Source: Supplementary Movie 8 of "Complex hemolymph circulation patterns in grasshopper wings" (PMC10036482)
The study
The authors inject fluorescent particles into live, restrained adult American bird grasshoppers (Schistocerca americana) and film and track them to measure how hemolymph (insect blood) moves in the wings and body at rest.

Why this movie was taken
It looks at the dorsal thorax, where the forewing circulation connects to a pumping organ. No genetic or drug treatment. The particles are green-fluorescent polystyrene beads, 3 and 6 µm, injected into the abdomen; the image is shown in grey. Some beads may be stuck to tissue. Right: the movie, head towards the top, with labels for the anterior thoracic wing heart (grey arrow), the anterior scutellar branch of the forewing (blue arrow) and the folded forewing; scale bar 200 µm, 0.91 µm per pixel. Left: a still map of the thorax, white box marking the region, with drawn hearts, dorsal vessel (pink) and scutellar branches (cyan); scale bar 1 mm. Printed: 593 frames recorded at 20 fps (about 30 s), playback 30 fps. No running clock.

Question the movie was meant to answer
How, if at all, do particles and tissue move in and around the anterior scutellar branch and wing heart over time?

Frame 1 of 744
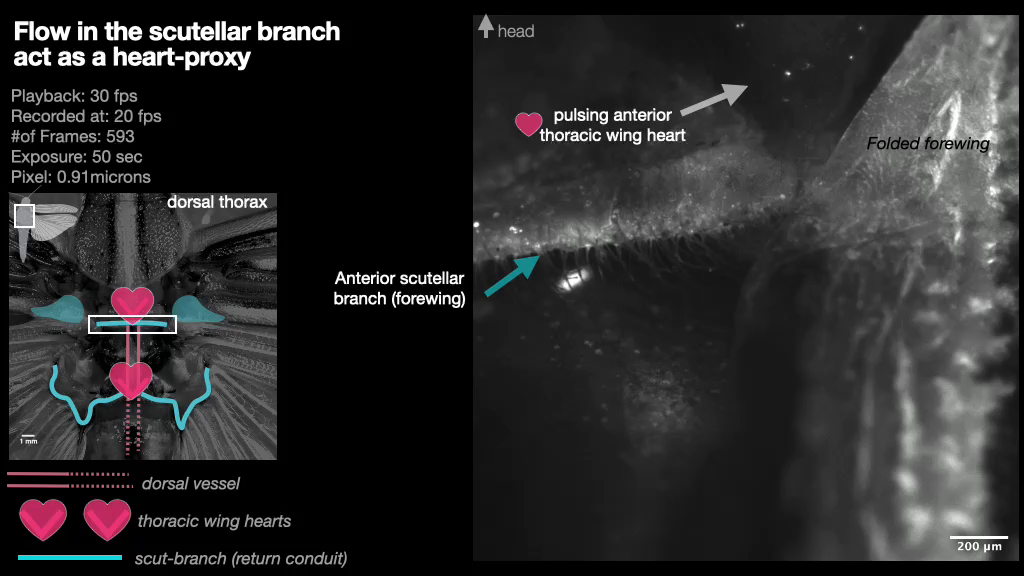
The grasshopper's open circulation is being filmed where blood leaving the forewing returns to the thorax. Hemolymph bathes the organs directly but runs through the wings inside tubular veins, supplying living tissue such as sensory neurons and tracheae and keeping the cuticle hydrated. The dorsal vessel drives blood toward the head, but narrow, distant wing veins need help. In adult insects, thoracic wing hearts are known to aspirate hemolymph out of the wing (PMC10113369); here the scutellar branch is drawn as the conduit that leads it back. If that holds, each beat of the anterior wing heart should tug on hemolymph in the anterior scutellar branch, so bead motion there could report heart rhythm.

The beads injected into the abdomen have already reached the thorax: bright points dot the scutellar branch, which crosses the thorax along a hair-fringed ridge of cuticle until it meets the margin of the folded forewing, and a few lie near the wing heart. The circulation has therefore carried tracer this far, though some beads may now be stuck to tissue. The broad glow of the wing and cuticle is probably largely autofluorescence, so it does not mark flow. One frame cannot reveal direction, speed or heartbeat; separating moving beads from fixed ones, and both from body movement, comes next.

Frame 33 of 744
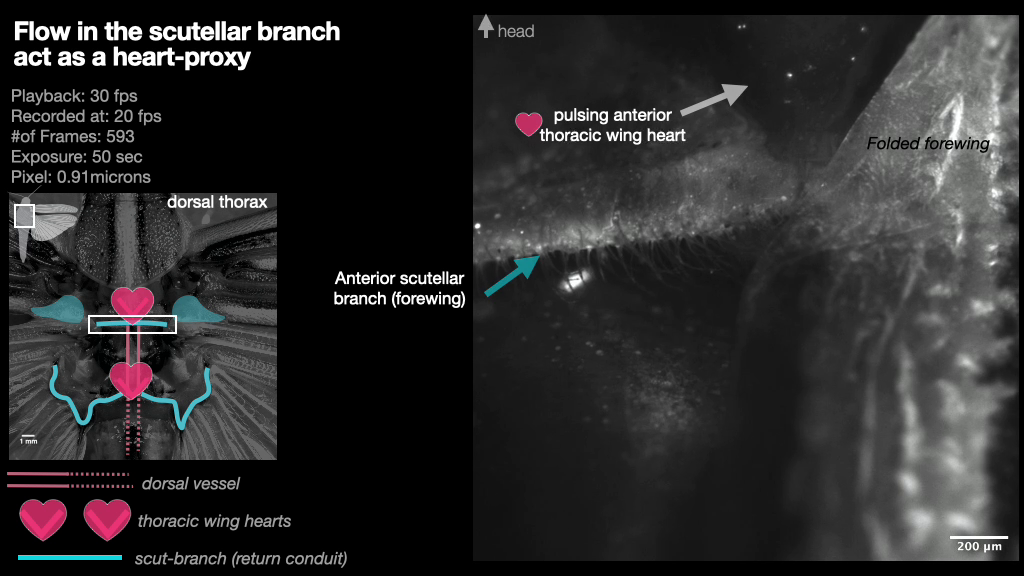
Hemolymph creeps, then darts, through the anterior scutellar branch as the wing heart gives its first visible beat. A group of loose beads, starting in the part of the branch farther from the folded forewing, moves wingward by about 220 µm in 0.7 s, some 0.3 mm per second. It then flares into a streak and is gone within a tenth of a second, so it probably accelerated out of view.

At that moment the spots beside the labelled heart jump headward by nearly 8 µm relative to the ridge, and a few fainter points near them light up. The bright clump behind the ridge rocks slightly earlier and changes outline. The ridge, its hairs and many small points along the branch hold position, so this is not movement of the whole body; the stationary points are probably stuck beads or cuticular spots.

A slow creep followed by a dart at the beat is what pulsatile pumping would produce, and it fits the idea that branch flow reports the heart. One coincidence cannot establish that link, nor tell whether the heart is squeezing or sucking at this instant.

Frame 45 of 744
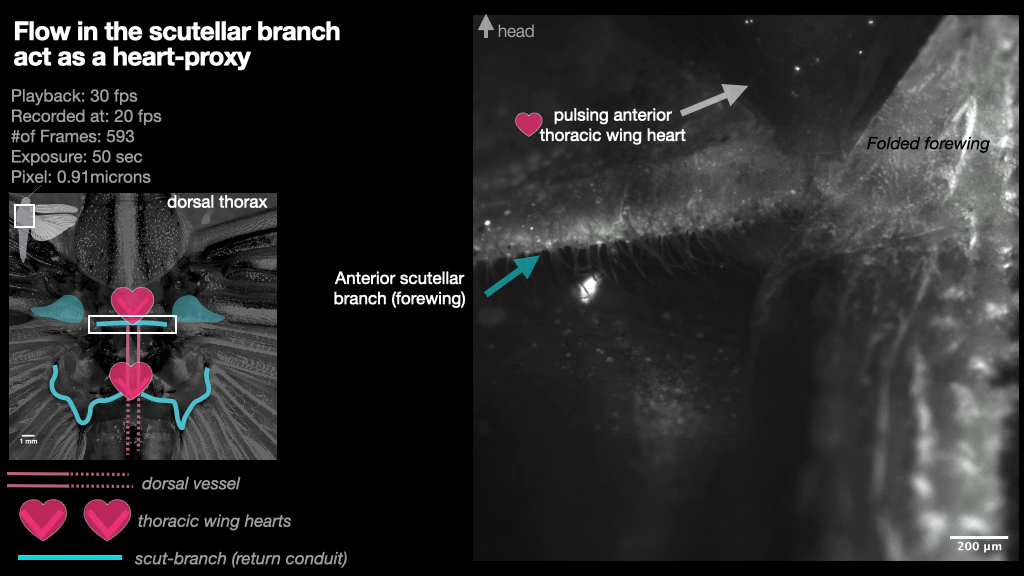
The thorax itself is now moving, so this interval reports tissue displacement more clearly than hemolymph flow. Over 0.6 s the spots near the wing heart, the scutellar ridge and the folded forewing all swing toward the forewing side, the body by about 25 to 35 µm and the wing veins by about 45 µm. Most of this happens in the first 0.2 to 0.3 s, then slows. The wing veins also sharpen, suggesting that the cuticle moved vertically into focus.

The movement is not perfectly rigid: the spots near the heart ride headward by about 20 µm, while cuticle spots behind the ridge move tailward by a similar amount. Thoracic plates are probably flexing or spreading slightly, perhaps through ventilatory pumping, a muscle contraction or a postural adjustment. A heartbeat is unlikely to displace the wing as well: the earlier beat shifted only the heart spots and the clump, and by far less.

A few bright points flare where the branch meets the forewing margin and then dim, moving with the tissue, so they are probably fixed marks passing through focus. No bead makes a clear run along the branch here; flow must be judged relative to the moving ridge.

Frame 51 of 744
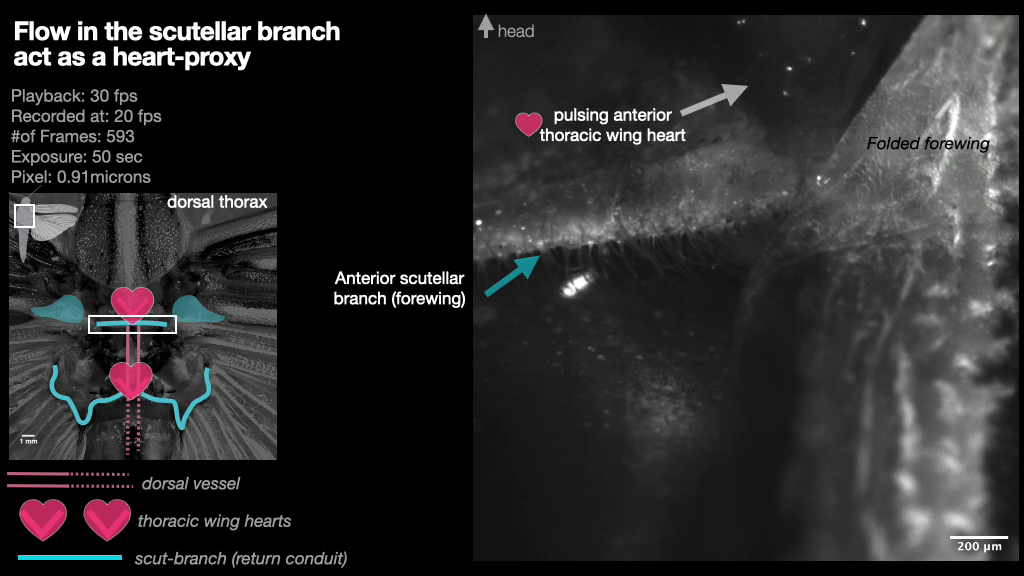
The thorax and forewing swing straight back inward, reversing the outward stroke, and the wing heart beats a second time as they do. Spots near the heart, the scutellar ridge and the cuticle behind it shift roughly 30 µm away from the forewing side, while the wing's veins move about 55 µm the same way. Most of this takes about 0.2 s. Outward and inward phases thus form one stroke of about a second, which looks muscle-driven; the wing travels farther than the body, so it is being drawn in as well as riding on the thorax.

During the return the heart spots jump headward by nearly 8 µm relative to the ridge, as they did about 1.4 s earlier. The jump stands out only against the moving ridge, so the beat continues through the body movement and is separate from it.

Bright points reappear where the branch meets the forewing margin, where similar ones flared during the outward phase, so they are probably fixed spots brought into focus rather than beads. Such movement could squeeze the return channel, but no bead runs along the branch.

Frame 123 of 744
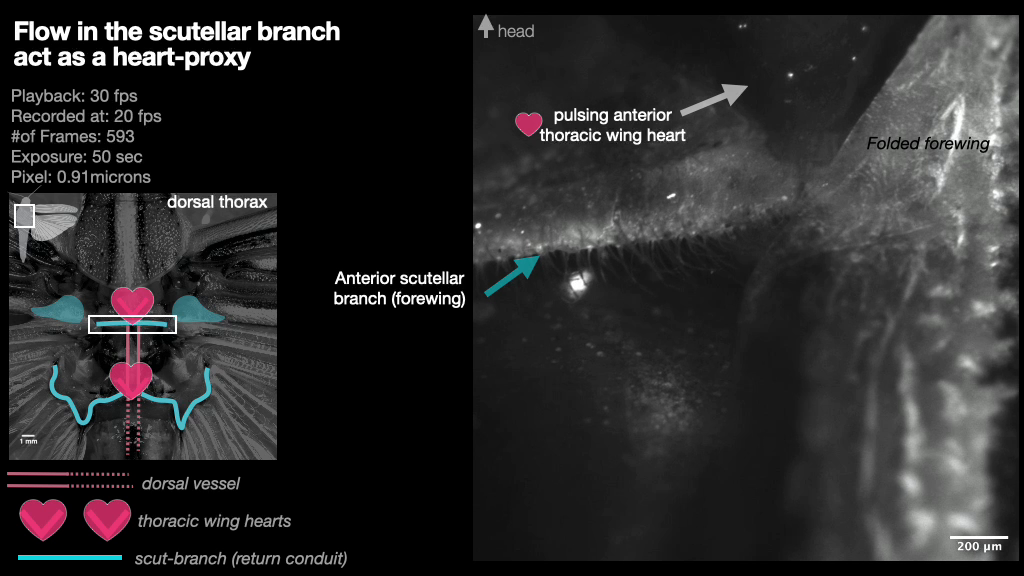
The body has settled, so bead motion again reports hemolymph moving through the scutellar branch, and it moves in pulses. A bead shoots past headward of the ridge, drawn into a streak of about 140 µm within a single image, which means at least 2 to 3 mm per second. It slows within about 0.2 s and then creeps on for some 0.6 s at only about 0.2 mm per second. It begins to quicken again just as the thorax starts to shift.

The wing heart beats twice here, about 1.4 s apart: the heart spots jump headward by 7 to 8 µm and relax, and the clump behind the ridge rocks each time, while ridge and wing hold nearly still. The dart follows the second of these beats by 0.3 to 0.4 s, and the creep fills the pause after it. With the first run, that makes two darts just after a beat, as expected if the heart drives the branch.

This run too heads toward the folded forewing. The labelled heart lies at this same end of the branch, so the beads may be approaching the heart rather than the wing's hinge. The bright points at the forewing margin dim while the tissue settles, as fixed spots would.

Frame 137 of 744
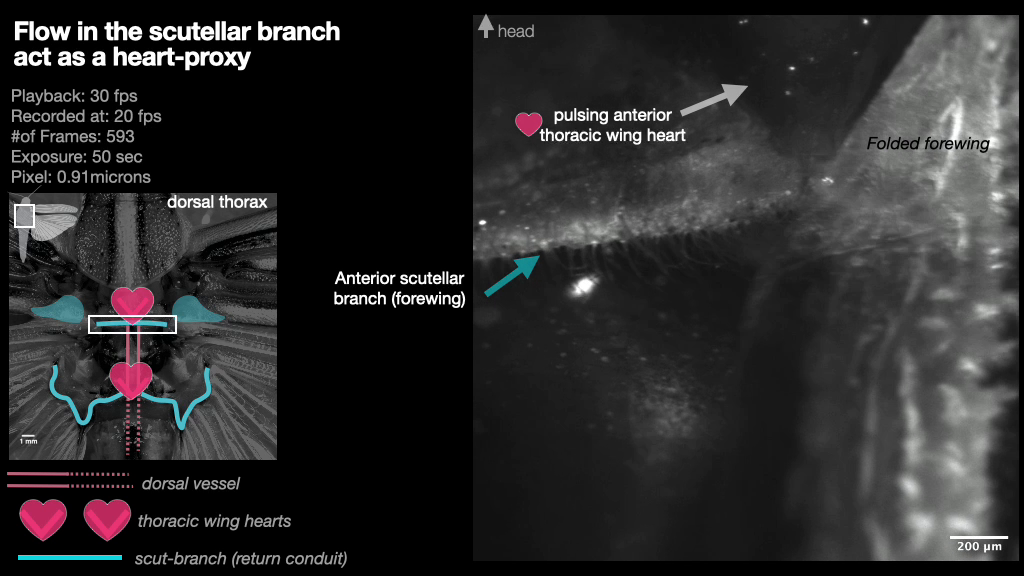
The thorax and forewing repeat their outward-inward stroke, and hemolymph speeds up during the outward part. The bead headward of the ridge, which had been creeping, now covers about 200 µm in 0.3 s, some 0.7 mm per second, and drops out of sight before the branch's wing-side end. The tissue moves the same way but only about 20 to 25 µm in that time, so this is a real run.

The wing veins swing outward by about 45 µm and the body by about 30 µm, with the heart spots riding headward by 20 to 25 µm. The wing then smears and snaps back inward as the interval ends. The first stroke had the same two phases, so paired muscle action is likelier than a twitch with elastic recoil.

The next heartbeat also falls inside this stroke, about 1.4 s after the last. Either the beat or the outward movement could therefore have sped the bead up, and they cannot be separated here. Bright points return at the forewing margin with the snap, again most simply as fixed spots changing focus.

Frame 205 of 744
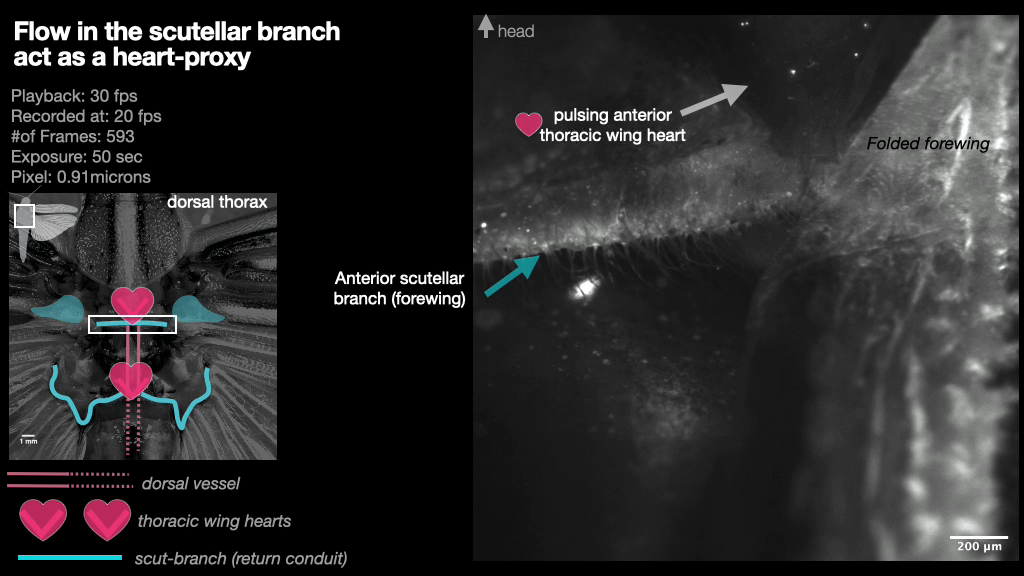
Hemolymph runs through the scutellar branch in two bursts, each timed with a wing heartbeat. A bead cluster enters at the end far from the forewing and creeps wingward at about 0.35 mm per second for half a second. Then, as the heart spots jump, it smears over some 200 µm in a single image, implying about 4 mm per second, and leaves within a tenth of a second. About 1.4 s later a second group enters just as the next beat begins, streaks over another 200 µm in one image and is gone in 0.2 s. Creep between beats and darts at the beat now recur, so a proxy link between flow and heart looks well supported.

The body stroke is separate. After its inward snap the thorax overshoots to roughly 30 µm beyond rest, drifts back over about 1.5 s, and in the last 0.7 s swings outward again, the wing by about 50 µm and the body by 30 to 35 µm. The overshoot was not seen after the first stroke. This slower cycle may be ventilatory, though no abdomen or spiracle is in view.

The points at the forewing margin light up with the stroke and move with the tissue, as fixed spots would.

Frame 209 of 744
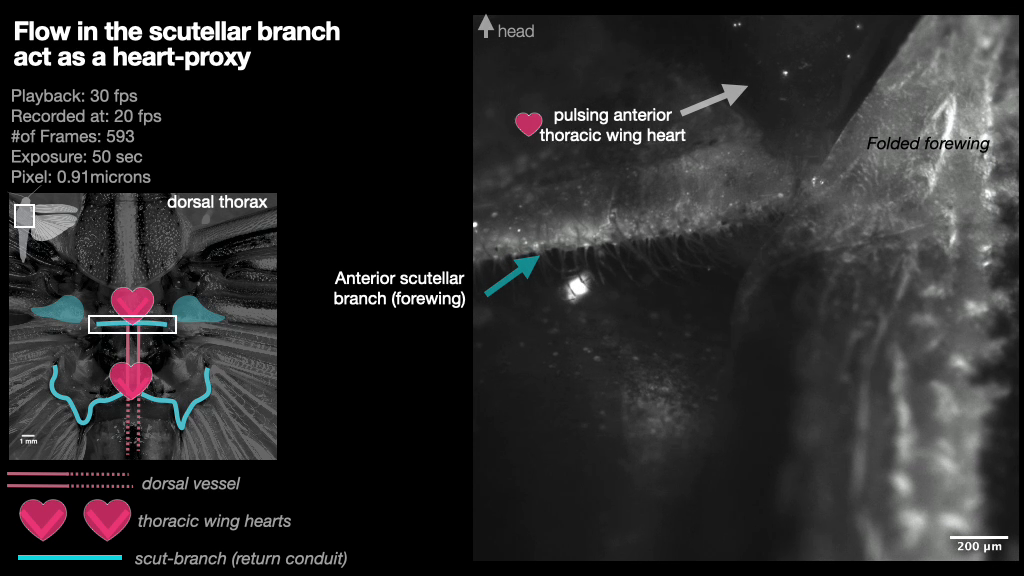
The thorax and forewing snap inward a third time, closing the outward swing that had just begun the stroke. Within 0.2 s the spots near the wing heart and the ridge move some 27 to 30 µm away from the forewing, and the wing veins about 50 µm the same way, so the wing again leads and travels farther than the body.

This snap comes about 3.5 s after the last, against about 4.4 s before, so the rhythm is regular in form but not strictly clocked. Every stroke so far has had the same outward-then-inward order, which favours a motor programme over chance twitches. Ventilatory pumping is the likeliest driver, although no abdomen or spiracle is in view.

The points at the forewing margin reappear during the snap, as they also did on the outward swing, which suggests fixed spots lifted into focus rather than beads arriving each time. No heartbeat is due within this fifth of a second, and no bead outruns the tissue along the branch. The stroke could still squeeze hemolymph through the return conduit.

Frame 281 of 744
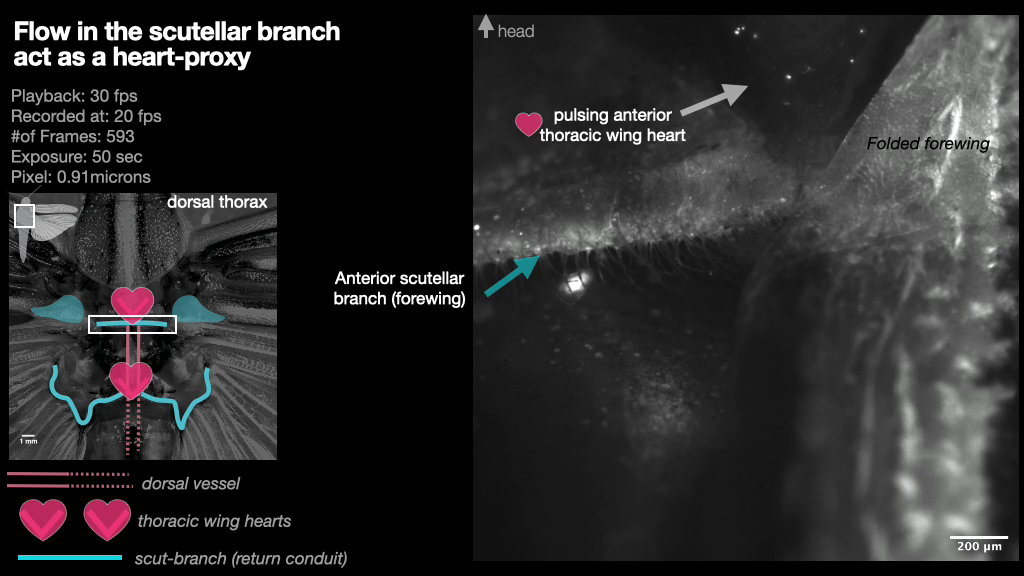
The wing heart keeps beating while the rest of the thorax comes to rest. Over about 3.6 s the heart spots make three headward jumps of 7 to 8 µm, about 1.4 s apart, and fainter points beside them light up each time and fade. The clump behind the ridge rocks slightly before each jump, while ridge and wing veins hardly respond. This beat, about 0.7 per second, is therefore local to the heart region and the structure behind the ridge; it is a little slower than the 0.8 to 1.0 Hz recorded from the abdominal heart of this species (PMC2672055).

After the third snap the plates also draw back together: the heart spots settle tailward by about 15 µm and cuticle spots behind the ridge edge headward by about 10 µm, reversing the spreading of the stroke. The wing creeps outward by some 15 µm, slowly, as passive elastic return would.

No loose beads appear in the branch in any of the three beats. Since the heart is plainly beating, this gap probably reflects a lack of tracer rather than stopped flow.

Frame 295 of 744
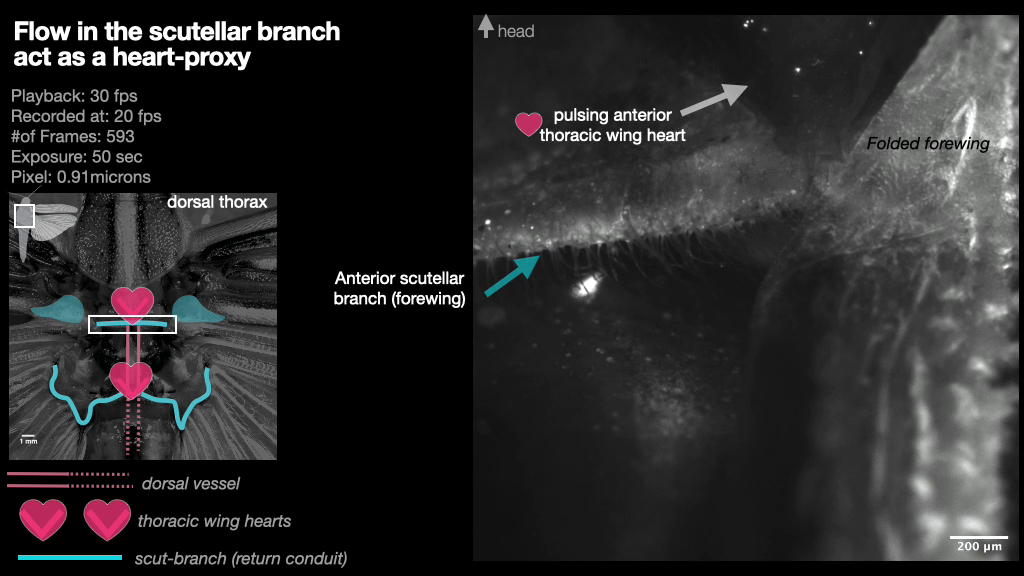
The thorax and forewing begin another stroke with an outward swing, and hemolymph rushes through the branch as they do. Over 0.7 s the heart spots and ridge shift about 30 to 40 µm toward the forewing side and the wing veins about 50 µm, mostly in the first half. The heart spots ride about 25 µm headward while cuticle behind the ridge moves tailward, so the plates spread again. This is the same opening phase as in the earlier strokes.

During the swing a bright bead cluster fills about 100 µm of the branch far from the forewing. A tenth of a second later it is strung out some 300 to 400 µm farther wingward, and after another tenth only a faint trace remains still nearer the wing. That is about 3 mm per second, as fast as the darts seen at heartbeats and in the same direction.

This time, however, the rush comes about 0.3 s before the heart spots are next due to jump, so the outward stroke itself may have drawn or pushed hemolymph along. Spreading plates could lower the pressure around the heart and help suction; that is a guess from one clear case.

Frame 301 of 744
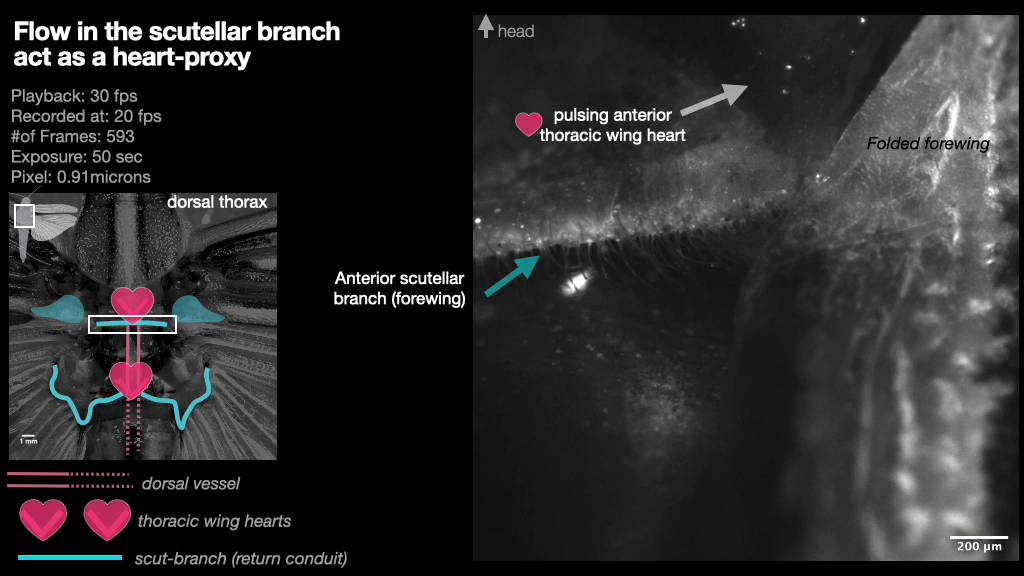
The thorax and forewing snap inward a fourth time, immediately after the outward swing, while the wing heart gives its next beat. The wing veins travel about 55 µm toward the body, and the heart spots and ridge about 30 µm the same way. Most of this takes about 0.2 s, and then the tissue nearly halts.

The snap follows the third by about 4.6 s, within the range of the earlier cycles. Each stroke so far has been an outward swing and then an inward snap, so opposing thoracic muscles probably fire in quick succession, perhaps within the ventilatory rhythm.

Against this movement the heart spots go on shifting headward by about 9 µm relative to the ridge, and a faint point tailward of them lights up, as on earlier beats. The heart therefore keeps its own pace through the body stroke. Its beat comes after the rush of beads has already left the branch, which supports some contribution of the outward swing to that rush. The points at the forewing margin return with the stroke, again as fixed spots coming into focus. No bead runs along the branch now.

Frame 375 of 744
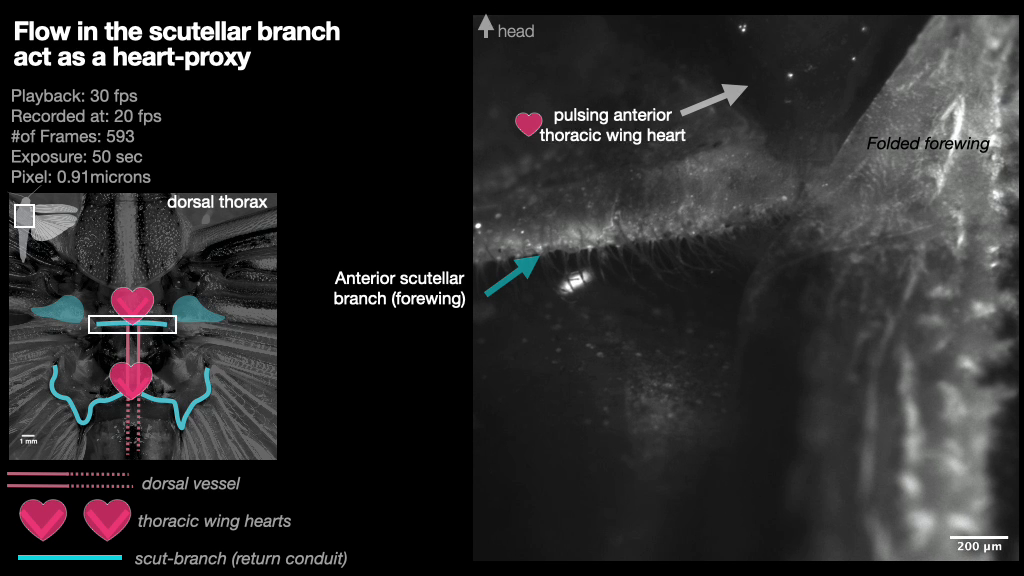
Hemolymph carries a bead group past the place where the branch meets the folded forewing, just after a heartbeat. Early in the interval, some 0.4 s after the last beat, a short streak crosses the forewing margin, and within 0.2 s a loose speckle spreads about 100 µm beyond it and fades. This is probably the cluster that rushed through the branch about 0.6 s earlier. Unlike the fixed points at the margin, the speckle changes place while the tissue barely moves.

The thorax then relaxes and rests for about three seconds. The heart spots settle tailward by roughly 30 µm, mostly within the first half second, and the head side of the ridge by about 20 µm, while the wing stays nearly in place, so the plates close from the head side.

Through this rest the wing heart beats twice more, about 1.4 s apart, each time jumping headward and lighting the faint points near it; these points are tissue-bound and not newly arrived beads. No further tracer enters the branch, so the last two beats report nothing about its flow.

